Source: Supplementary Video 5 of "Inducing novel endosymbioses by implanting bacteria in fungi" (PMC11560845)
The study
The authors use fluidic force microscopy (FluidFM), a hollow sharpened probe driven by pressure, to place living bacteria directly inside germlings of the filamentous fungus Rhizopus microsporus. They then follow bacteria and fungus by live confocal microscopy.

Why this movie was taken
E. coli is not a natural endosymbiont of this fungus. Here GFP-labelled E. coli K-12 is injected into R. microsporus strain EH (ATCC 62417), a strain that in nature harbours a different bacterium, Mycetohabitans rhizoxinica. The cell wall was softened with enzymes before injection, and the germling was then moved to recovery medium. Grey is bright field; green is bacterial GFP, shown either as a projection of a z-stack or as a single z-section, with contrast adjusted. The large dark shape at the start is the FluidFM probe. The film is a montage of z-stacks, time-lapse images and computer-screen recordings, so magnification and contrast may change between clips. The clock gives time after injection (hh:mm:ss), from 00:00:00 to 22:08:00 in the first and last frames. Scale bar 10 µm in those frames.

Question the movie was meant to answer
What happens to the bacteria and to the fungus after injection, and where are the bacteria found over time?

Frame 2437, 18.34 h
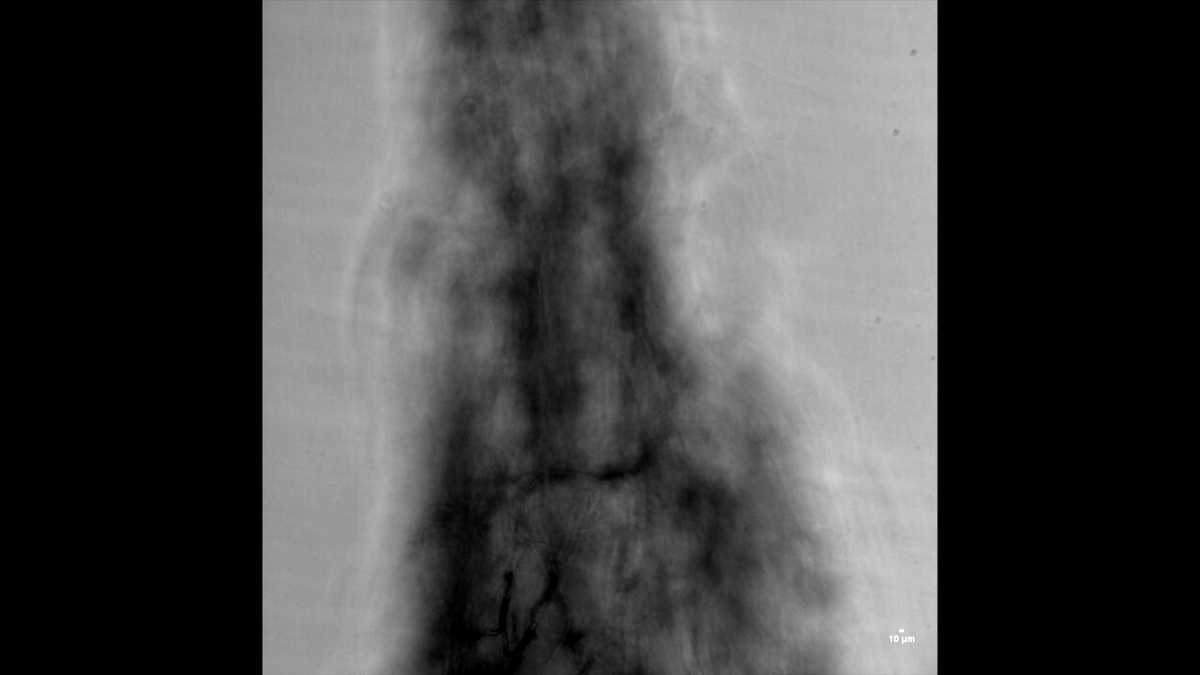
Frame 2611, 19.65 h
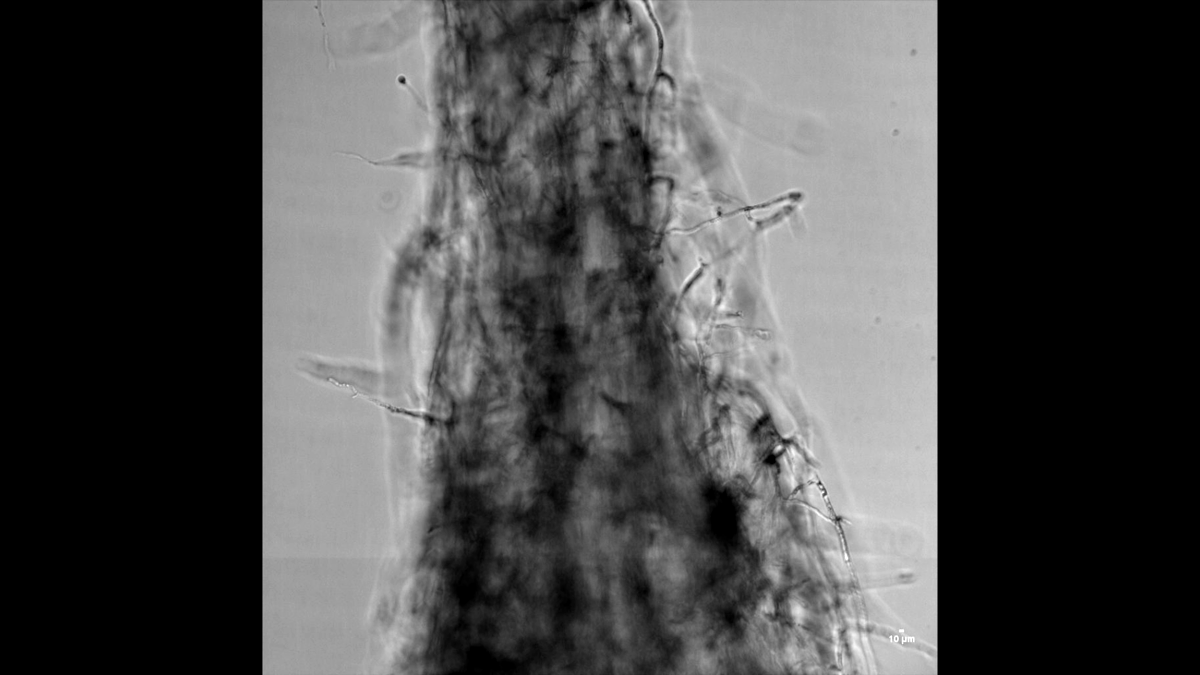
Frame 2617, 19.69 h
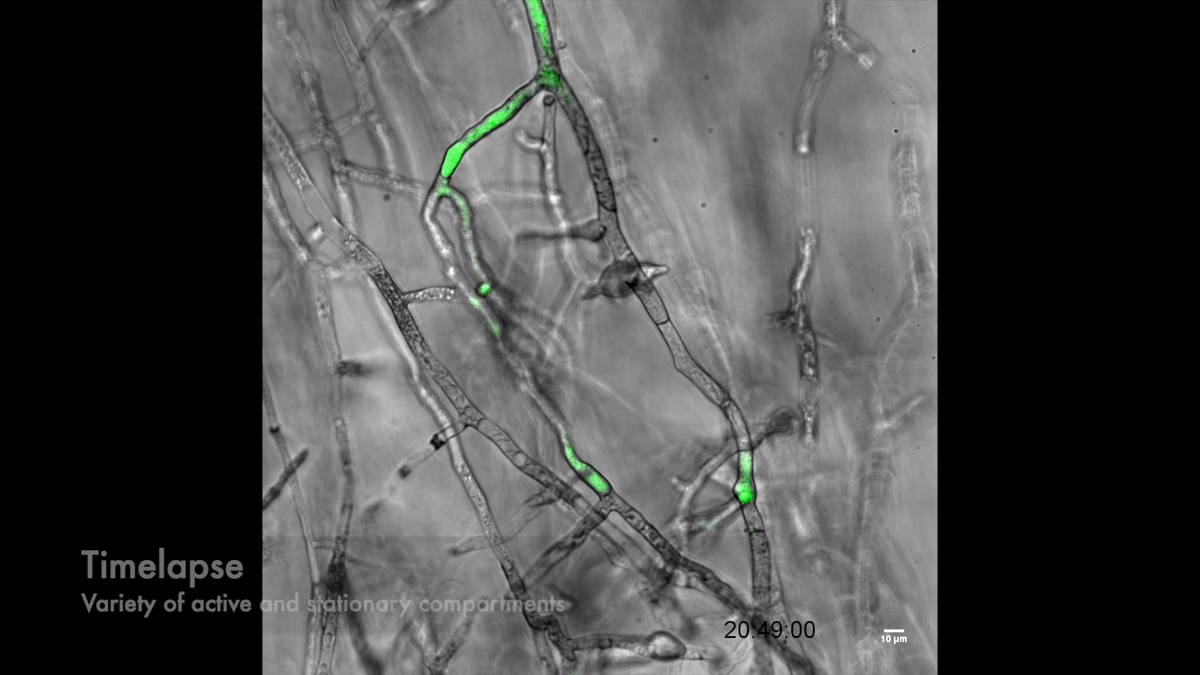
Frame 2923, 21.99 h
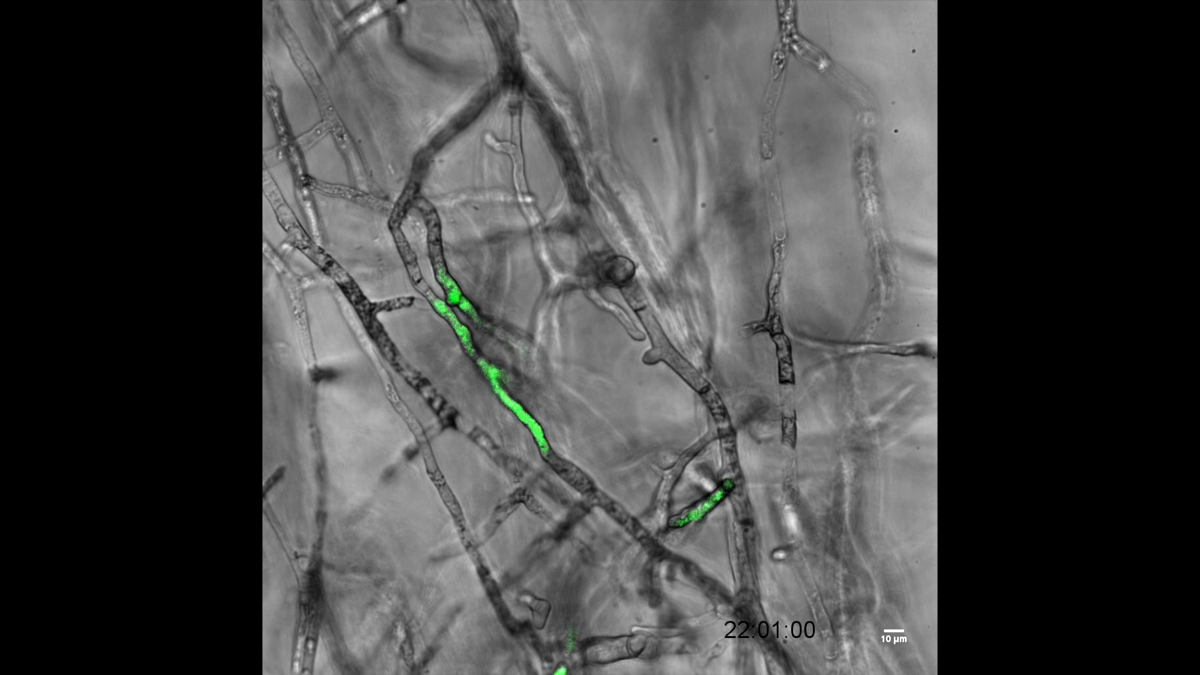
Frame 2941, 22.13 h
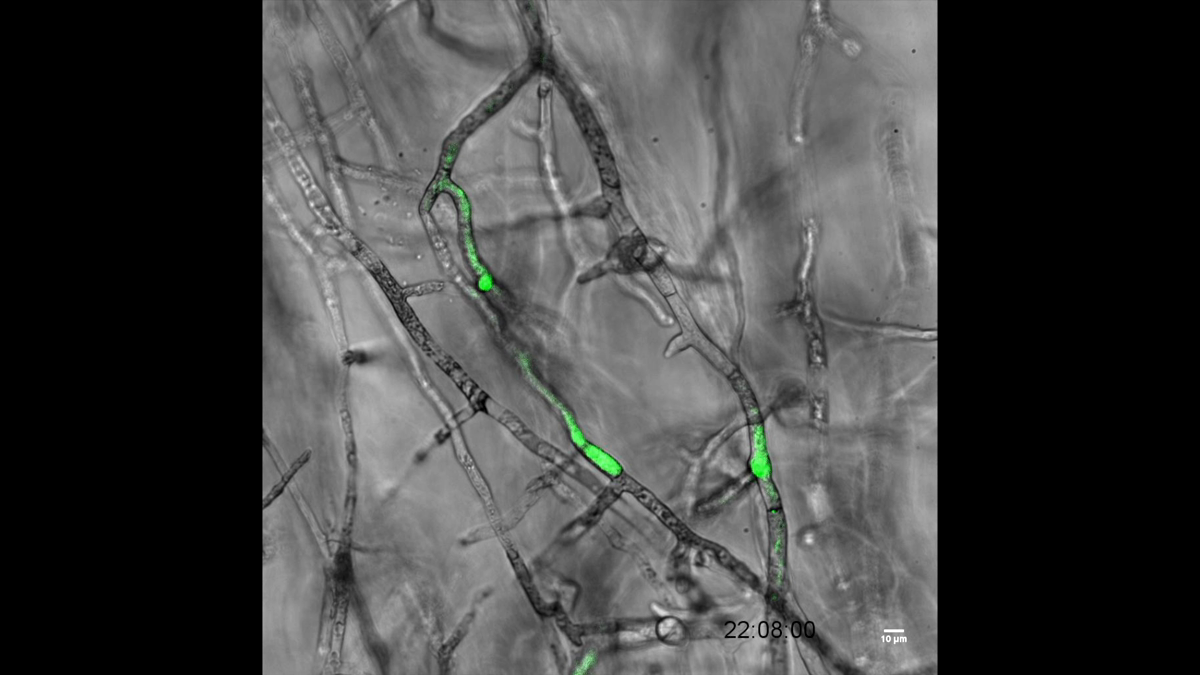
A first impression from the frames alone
A packed E. coli column drains through a fixed point before the fork, as if through a narrow pore or incomplete septum. The densest part of the column keeps its distal, tapered face at the same place just before the fork at 20:49, 21:11 and 21:40, while its rear edge shortens toward that face and the branch beyond the fork brightens. A freely sliding plug should move both ends together. This hourglass-like draining suggests the bacteria pile up at a constriction and pass slowly. Late cross-walls in Mucoromycota are usually considered sealing structures, so a septum that slows but passes bacteria would make containment a matter of degree. The fixed dense face is seen; the pore or partial septum is a guess, and a local bend, a wider stretch of hypha or simple flow division at the fork could look similar.

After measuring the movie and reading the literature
Apparent bacterial draining is a drifting focal plane
Bacteria packed in one fungal thread seem to drain through a fixed point, but their brightness rises and falls together with the sharpness of the thread's own walls, so the change is mainly the microscope's focus moving along a tilted thread.

The question was whether E. coli packed in a Rhizopus hypha drains slowly through a narrow pore before a fork. What follows concerns one fork in one clip. The plane of 20:49 is never revisited, and neither a z record nor a wall stain exists for this clip.

The first reader saw two real things: the plug ends at a fixed face, and the branch beyond brightens while the plug dims. GFP traced along the hypha shows the face at 217-220 px from 20:49 to 21:41. The rear hardly moves either (183 to 189 px). Bands brighten or fade in place; no front travels.

The deciding test uses the fungus rather than the bacteria. If focus moves along a tilted hypha, its walls should sharpen and blur in sequence, with GFP following. Wall sharpness is best at frame 2701 in the plug, 2811 at the neck, 2821 at the fork, then 2886 and 2916 down the branch. Inside the claimed window, with the slow time trend removed, GFP follows sharpness in 7 of 8 segments; the neck is the exception. Frame to frame it does so in 6 of 8.

Later the arm, plug and fork vanish and reappear. At 22:08 wall sharpness alone matches frames 2876-2881, and GFP independently picks the same frames. The match is imperfect: 4 of 8 segment values fall inside the expected range, with trunk and arm higher and the branch lower. Plug and branch change oppositely in 22 of 34 steps, 9 of them the wrong way for draining and 13 the draining way, so step signs alone are not decisive. A z-scan in Supplementary Video 6 also shifts GFP along a compartment ending at a calcofluor-stained septum.

I conclude that focus drift makes most of the draining (about 90%). The trunk's fast early dimming may include bleaching or real change. The fixed face coincides with a dark line across the lumen. I read it as a septum at about 75%; whether it is wall, and whether it is complete, is untested. Bacteria beyond it may be a separate group or may have passed before it formed. A small leak is not excluded, but none is seen.

The source paper reports septa around dense E. coli, marks three in another field (Fig. 2a) and says sparse bacteria were not consistently sealed off. PMC10746252 reports septa with M. rhizoxinica mutants. Nothing biological is left as new; the draining is best scored as an imaging artefact.

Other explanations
1) Slow passage through a perforated or incomplete septum. For: cross-line with bacteria on both sides. Against: no moving GFP; dimming and brightening follow wall sharpness. Permeability itself untested. About 3% as main cause of the change.
2) Open constriction, bend or jam. For: GFP-positive width about 10 px at the neck against 18 px in the dense segment (biased by the GFP dip). Against: as 1, and the cross-line. About 2%.
3) Bleaching or death upstream with growth in the branch. For: part of the level trend; trunk falls fast, 2764 to 602, by 21:01. Against: partial trunk rebound (415 to 798), detrended focus coupling. About 4% as main cause; a minor share is not excluded.
4) Flow division at the fork. Against: fixed bands. Under 1%.
5) Loss by bursting. For: particles outside near the fork around 2876-2891. Against: starts after the claimed window, and GFP returns at 2941. About 1%.

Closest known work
PMC11560845 (opened): the nearest; same movie; septa contain dense E. coli; nothing on passage through a septum in the passages read.
PMC10746252 (opened, passages): R. microsporus septa with MTAL-deficient M. rhizoxinica, citing earlier hyphal trapping; same response, different bacterium.
PMC7138781 (opened, passages): mucoromycete hyphae generally non-compartmentalized; 50-500 nm pores in ascomycete and basidiomycete septa; no bacteria.
PMC2695808 (not opened, abstract only): closable septa in Schizophyllum commune.
Left as new: nothing biological.

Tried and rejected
Sequential registration drifted late; replaced by template matching.
My first focus index (lumen darkness of one branch segment) was weak: frame-to-frame rho for branch1 -0.22, p 0.22, dense 0.33, p 0.053, neck and branch2 not significant. It also mis-matched the return (2941 to 2886: dense 335 against 32). Replaced by local wall sharpness.
Whole-clip sharpness against GFP was weak for branch1 (0.40) and branch2 (0.24, p 0.095); within the window branch2's level correlation is -0.30 (p 0.075), positive only after detrending.
Background similarity mixes focus with growth. Bright field is the red channel of an overlay; some green bleed-through into it is not excluded. The z-stack count in this movie's septa clip was qualitative only. Searches on Mucorales septal pores found nothing directly relevant.

